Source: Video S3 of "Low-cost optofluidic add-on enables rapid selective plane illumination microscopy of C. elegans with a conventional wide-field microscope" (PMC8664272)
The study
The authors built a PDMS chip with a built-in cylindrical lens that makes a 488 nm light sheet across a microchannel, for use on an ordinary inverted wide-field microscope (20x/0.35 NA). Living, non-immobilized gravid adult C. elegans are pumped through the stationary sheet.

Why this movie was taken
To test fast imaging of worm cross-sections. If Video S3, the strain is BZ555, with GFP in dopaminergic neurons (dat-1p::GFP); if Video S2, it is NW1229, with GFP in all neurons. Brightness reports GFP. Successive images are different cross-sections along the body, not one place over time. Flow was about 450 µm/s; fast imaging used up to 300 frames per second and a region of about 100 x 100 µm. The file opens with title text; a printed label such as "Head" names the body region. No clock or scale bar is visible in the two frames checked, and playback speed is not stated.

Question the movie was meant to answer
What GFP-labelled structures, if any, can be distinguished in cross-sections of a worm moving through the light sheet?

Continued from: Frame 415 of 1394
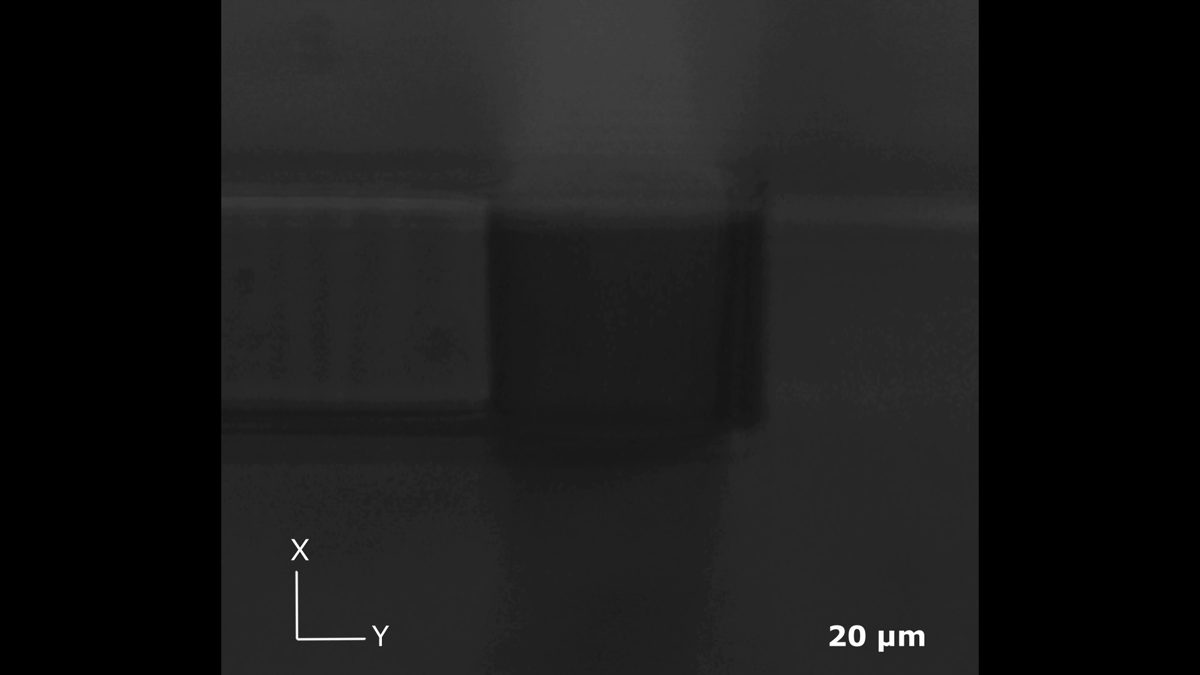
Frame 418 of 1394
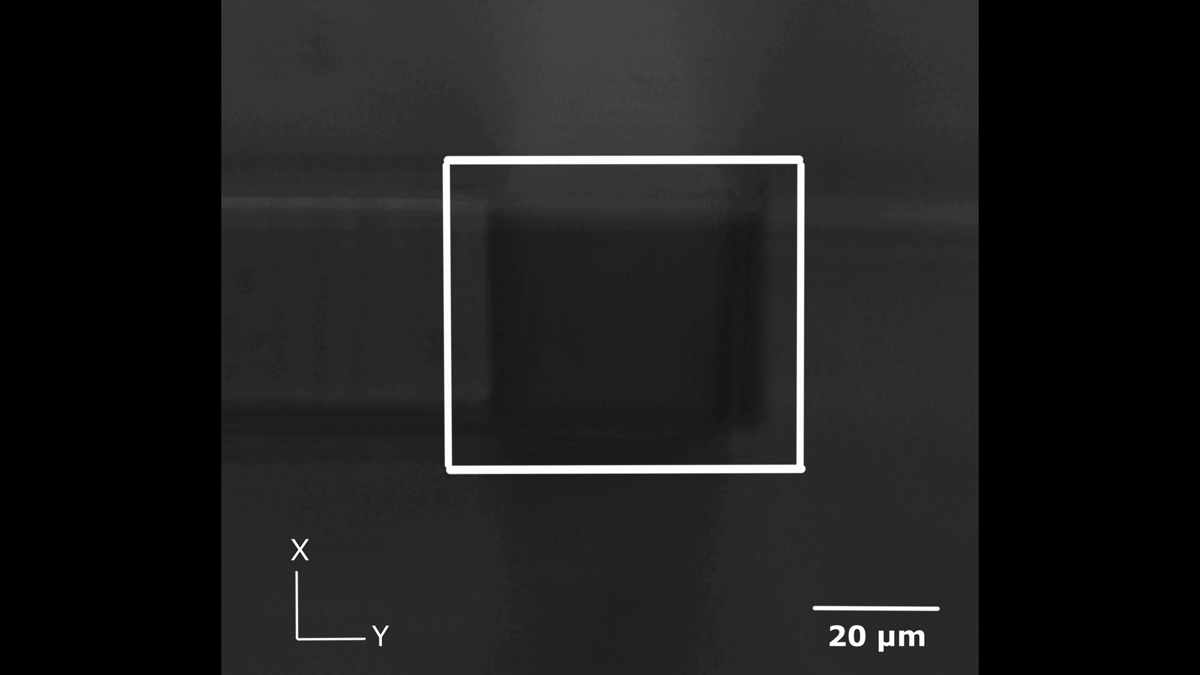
The worm is still outside the light sheet. The probable lumen holds no body outline, tissue texture or compact *dat-1p::GFP* spot, and the rectangle now around it is the authors' annotation, presumably marking where the worm section will appear.

The 20 µm bar has now appeared and corrects my rough 30 µm estimate: the dark lumen measures about 40 µm wide and 35 µm high, inside a rectangle of about 55 by 50 µm. From known anatomy, a head at the level of the pharynx should nearly fill that space, whereas an egg-filled midbody, often 60 µm or more across, would have to be compressed and lengthened, or push out the elastic PDMS walls. Squeezing would probably displace the intestine and eggs, and could activate the body-wall touch neurons. The CEP and ADE somata, in the narrower head, should keep their normal arrangement better than midbody tissue.

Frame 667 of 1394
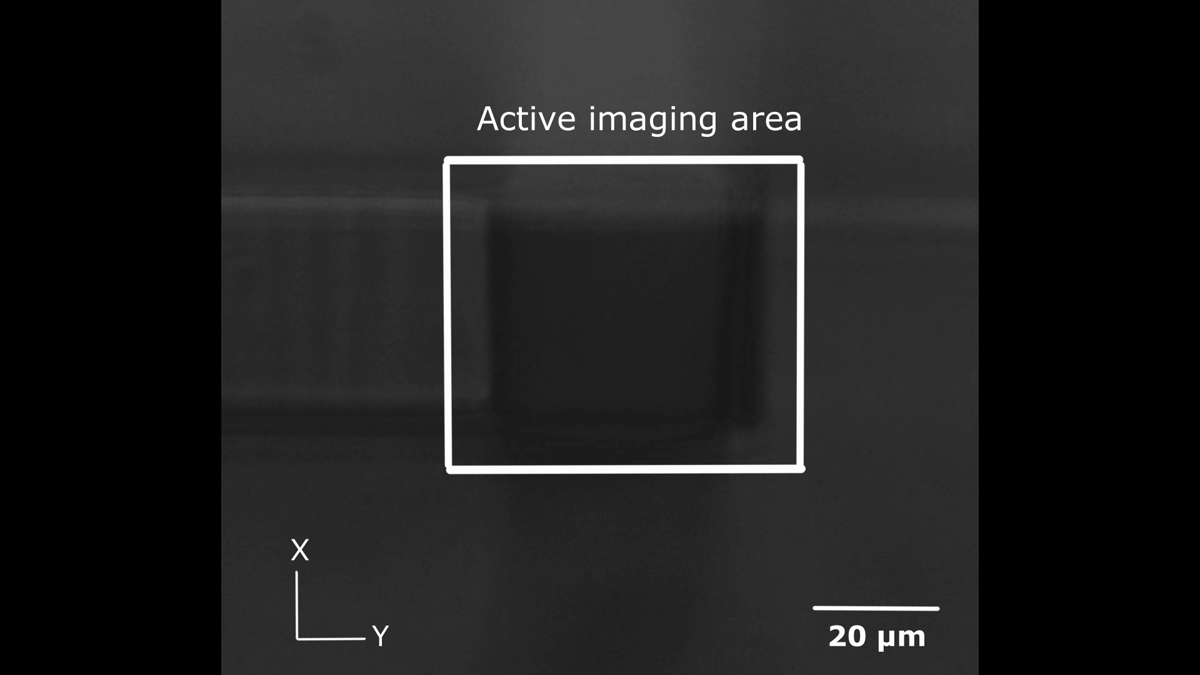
The worm is still outside the light sheet. The probable lumen holds no body outline, tissue texture or compact *dat-1p::GFP* spot, and its brightness stays essentially level through this long interval. The new label, "Active imaging area", supports the earlier reading that worm sections will appear inside the rectangle.

With the fade-in apparently over, the dim lumen can serve as a rough worm-free reference for later sections. If the authors are holding a still image here, however, its steadiness says nothing about real background fluctuation. The narrow dark band along one side of the lumen also stays fixed, so it is probably a channel wall or edge and should not later be taken for cuticle. Body tissue should add scatter and autofluorescence to this reference, so dopaminergic somata must stand out from the surrounding tissue, not just from the empty channel.

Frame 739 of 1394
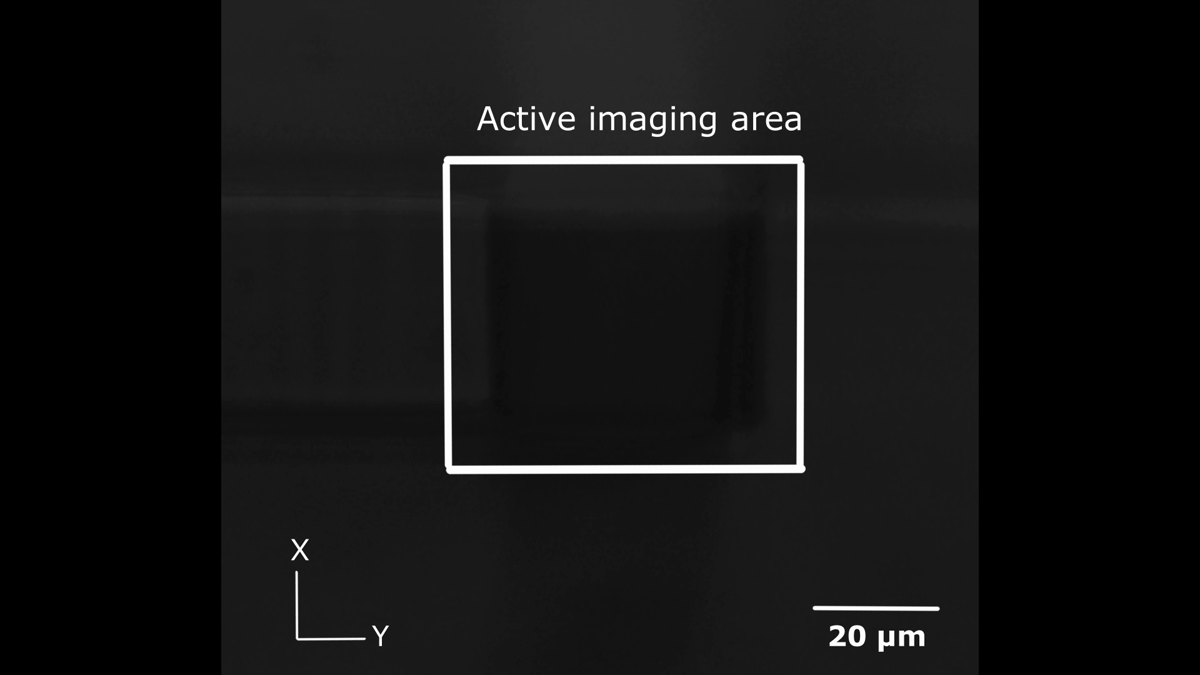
The worm is still outside the light sheet. The probable lumen holds no body outline, tissue texture or compact *dat-1p::GFP* spot. Lumen and chip dim together and steadily, with their edges fixed, while the rectangle and labels keep full brightness. This is most likely the authors fading out the chip picture. Bleaching of GFP is not a good explanation, because no labelled neuron is in view, and an arriving body should add scatter and autofluorescence inside the lumen, not darken the walls as well.

The fade weakens my earlier suggestion that the lumen could serve as a worm-free reference: the worm recording may be a separate clip with its own brightness scaling. Dopaminergic somata should therefore be judged against neighbouring tissue in the same section, and against sections just before and after. The rectangle remains, so it probably still marks where those sections will appear.

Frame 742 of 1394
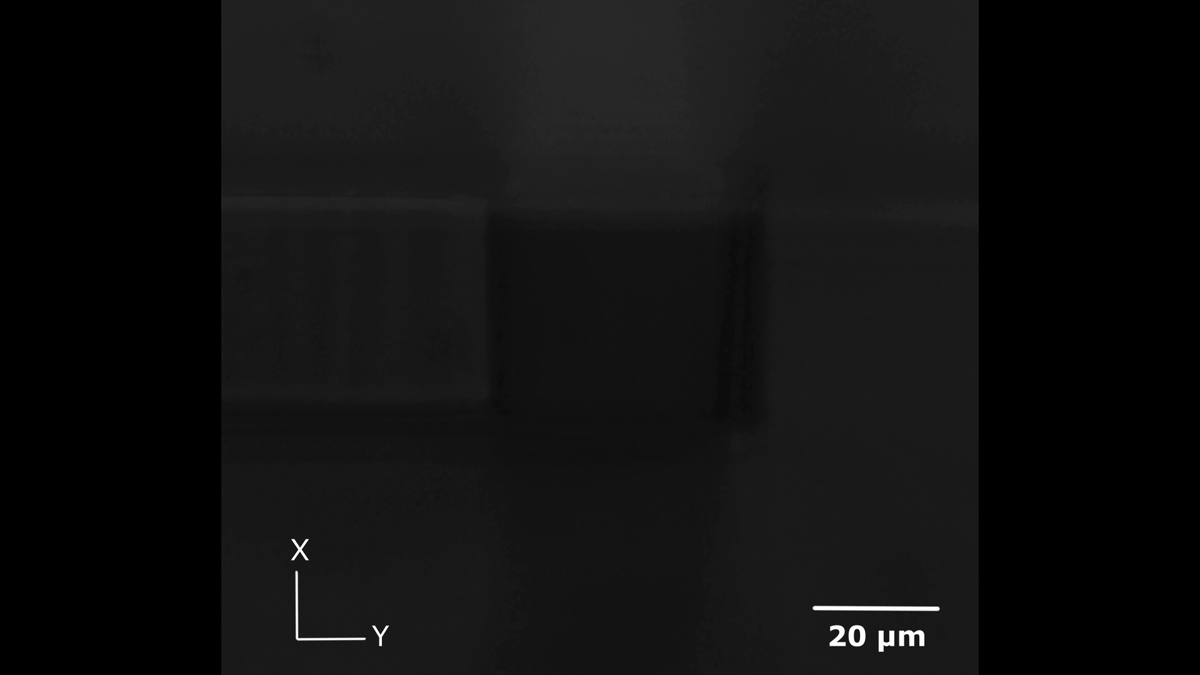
The worm is still outside the light sheet. The lumen keeps its straight walls and holds no rounded body outline, tissue texture or compact *dat-1p::GFP* spot. Only the authors' rectangle and its label have gone.

The chip dims by only about another 3%, continuing the slow decline of the previous interval. This still fits a gradual fade-out of the channel picture, and nothing here reports on the animal. How the worm recording will be scaled therefore remains unknown. CEP, ADE and PDE somata, which hold the most GFP, should survive almost any scaling, while thin CEP dendrites and weak intestinal autofluorescence might fall too low to see. Missing dendrite profiles would therefore not show that those processes lack GFP.

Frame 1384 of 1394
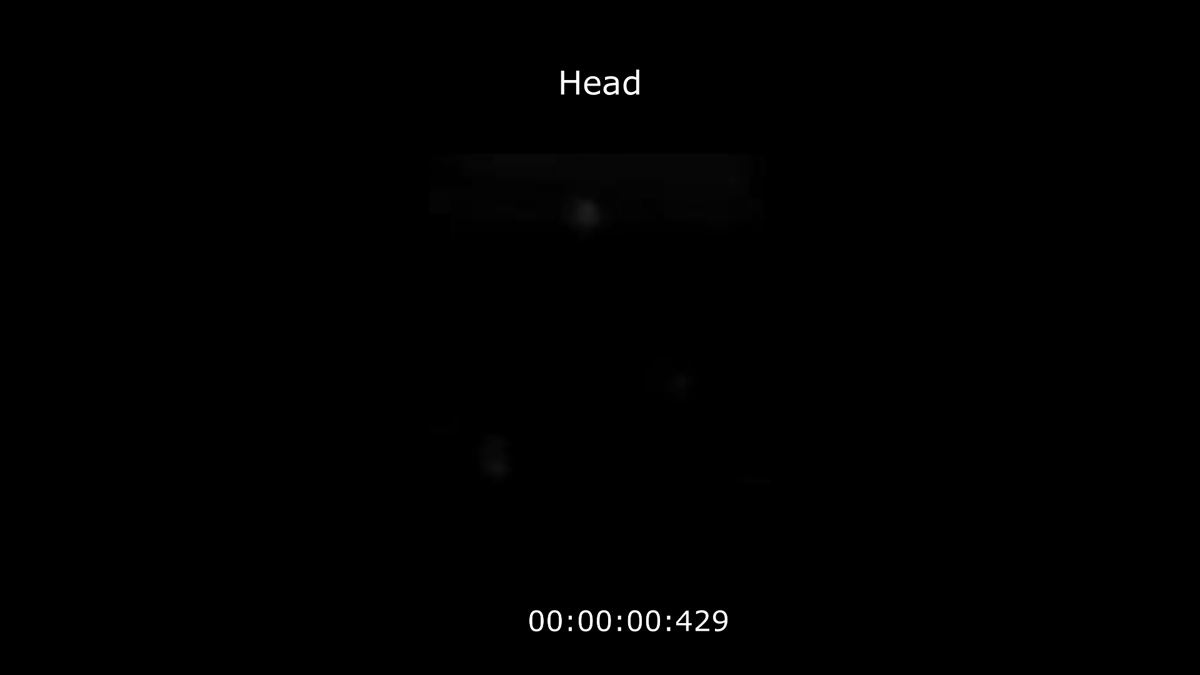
The worm's head has now passed through the light sheet, head first, in about 50 sections roughly 8.5 ms apart on the clock, or about 4 µm apart if flow was 450 µm/s. The first sections (5-132 ms) show *dat-1p::GFP* streaks and spots that the authors label CEP dendrites. They thin to about four main spots by 124-132 ms, as four CEP dendrites would give. The streaks and the sideways shift of the pattern suggest that the nose was tilted or bending.

Under the authors' CEP neuron label, GFP then forms a ring about 20 µm across around an unlabelled core (166-175 ms), most likely CEP axons in the nerve ring around the pharynx. Two rounded profiles about 5 µm wide follow beside it (209-243 ms), probably CEP somata. In the sections labelled ADE, two signals about 39 µm apart on opposite sides of the head peak at 302 and about 370 ms. They fit an ADE pair reached one member at a time by a tilted head.

This section, at 429 ms, is about 190 µm from the start if flow was steady. Its two brighter signals can be followed back to that pair, drifting about 10 µm sideways, so they are probably the last of the ADE cells or their processes, not CEP somata. The third, fainter signal is unidentified. All three were equally dim before the scale bar and axes left the picture, so they mark little labelled cytoplasm in the section. No body outline is convincing.

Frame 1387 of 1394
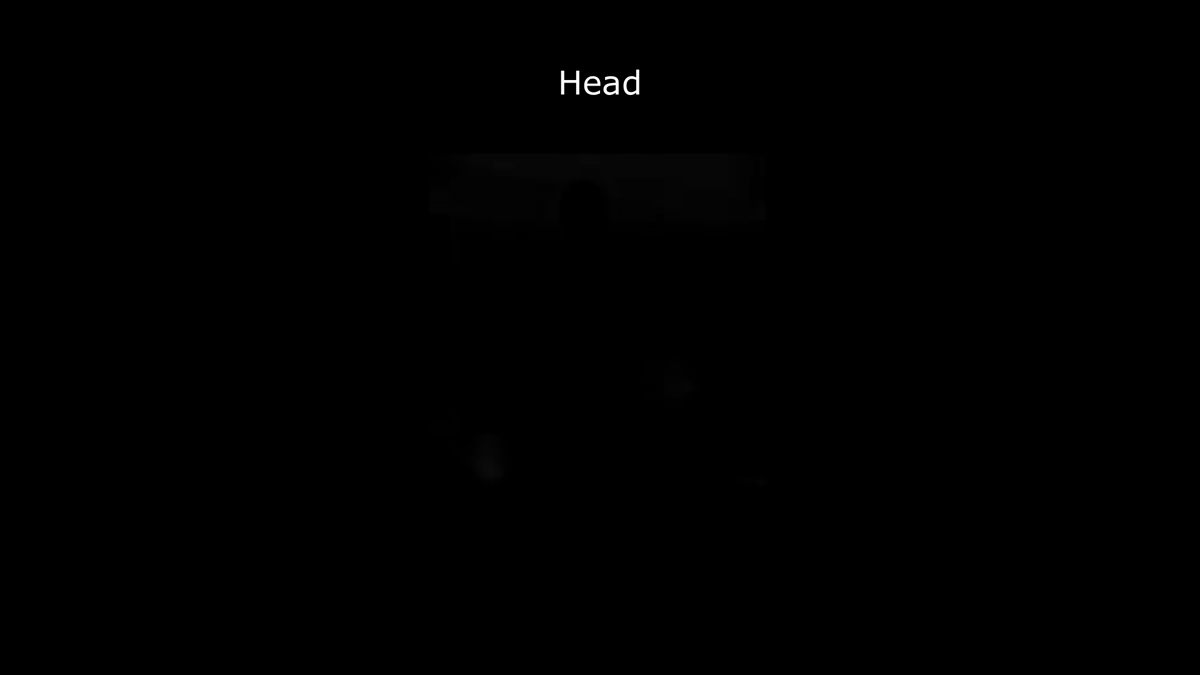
The worm's head shows no new section here. The recording has most likely ended with the section at 429 ms, and what remains is a degraded copy of it. The two fainter *dat-1p::GFP* signals stay in essentially the same places at about half to two-thirds of their former brightness, and the clock has gone. The brightest signal has given way to a dark patch in its place, while its dimmer partners survive and the head label keeps full brightness.

That pattern does not suit an even fade, bleaching or GFP being switched off, and with the partners unmoved it does not suit one dopaminergic cell leaving the light sheet. Video compression is the likeliest cause, so the dark patch should not be read as an unlabelled cell or the pharynx.

This frame therefore cannot say whether the three signals are somata or neurites. That rests on the preceding sections, in which the brightest was a compact profile 2-3 µm wide that persisted, dimming, over many sections under the ADE label. This would suit the end of an ADE soma or a process running along the body.

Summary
The system is a living gravid *C. elegans* of strain BZ555, pushed through a stationary light sheet that cuts it crosswise. The *dat-1* promoter drives GFP in eight dopaminergic neurons; from known anatomy, six (four CEP, two ADE) are in the head. Because GFP turns over in hours, brightness changes during transit mainly map anatomy, not dopamine release or firing.

Titles fill frames 52-358. From about frame 367 to 835 the movie shows a still picture of the empty channel, with a lumen of about 40 by 35 µm; its brightness changes are editing fades. From frame 844 the head crosses the sheet nose first. The clock runs from 5 to 429 ms in steps of about 8.5 ms, with each section held for about ten movie frames. At 450 µm/s this is about 4 µm per section and 190 µm in all. Only the head is shown.

The sections run from CEP dendrites (frames 871-1030) through a ring around a dark core (1066-1078) and rounded profiles beside it (1117-1156) to sections labelled ADE (1171-1345). Frame 1384 is the last section. At frame 1387 only a degraded copy of it remains.

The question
The movie answers it well for the head and not at all for the rest of the body. Four kinds of labelled structure can be told apart:
- thin CEP dendrites, as spots and streaks, with about four main spots at 124-132 ms;
- a ring about 20 µm across around an unlabelled core, most likely CEP axons in the nerve ring;
- rounded profiles about 5 µm wide beside the ring, probably CEP somata;
- two compact signals about 39 µm apart in the sections labelled ADE, which fit the ADE pair.

The authors' labels name the cell classes; I cannot name individual cells. Their order matches a head-first pass, and the authors' pan-neuronal movies also show sensory dendrites and a nerve ring in the head, with much denser signal. The brightest sections (192-200 ms) merge into a haze in which neighbouring profiles are not separated. No body wall or pharynx is outlined, and PDE neurons were not imaged.

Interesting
1. The two signals in the ADE-labelled sections peak about 60-70 ms apart (302 and about 370 ms), roughly 30 µm at 450 µm/s, although the ADE cells form a left-right pair. A tilted or bent head would explain this, as well as the early streaks and sideways drift. Confidence is moderate for tilt and low for its angle. Test: image the body outline in a second channel and realign the sections to the body axis.

2. Two spots beside the ring persist from about 209 to 319 ms, some 50 µm at the stated speed, narrowing from about 5 to 2 µm. That is too long for a soma alone. They may be somata followed by processes running along the body, or the worm may have moved more slowly than stated. Confidence is low. Test: track worm speed directly and compare with a stationary BZ555 stack.

3. The persistent pair drifts to the edge of the imaged area, beyond the lumen wall seen earlier if the two pictures are aligned. The head may push out the soft PDMS, but misalignment is as plausible, because the imaged area is offset from the drawn rectangle. The lumen is also narrower than a typical gravid midbody, so passage may squeeze eggs and intestine, though I saw no midbody. Confidence is low. Test: record transit in brightfield and measure wall position with and without a worm.

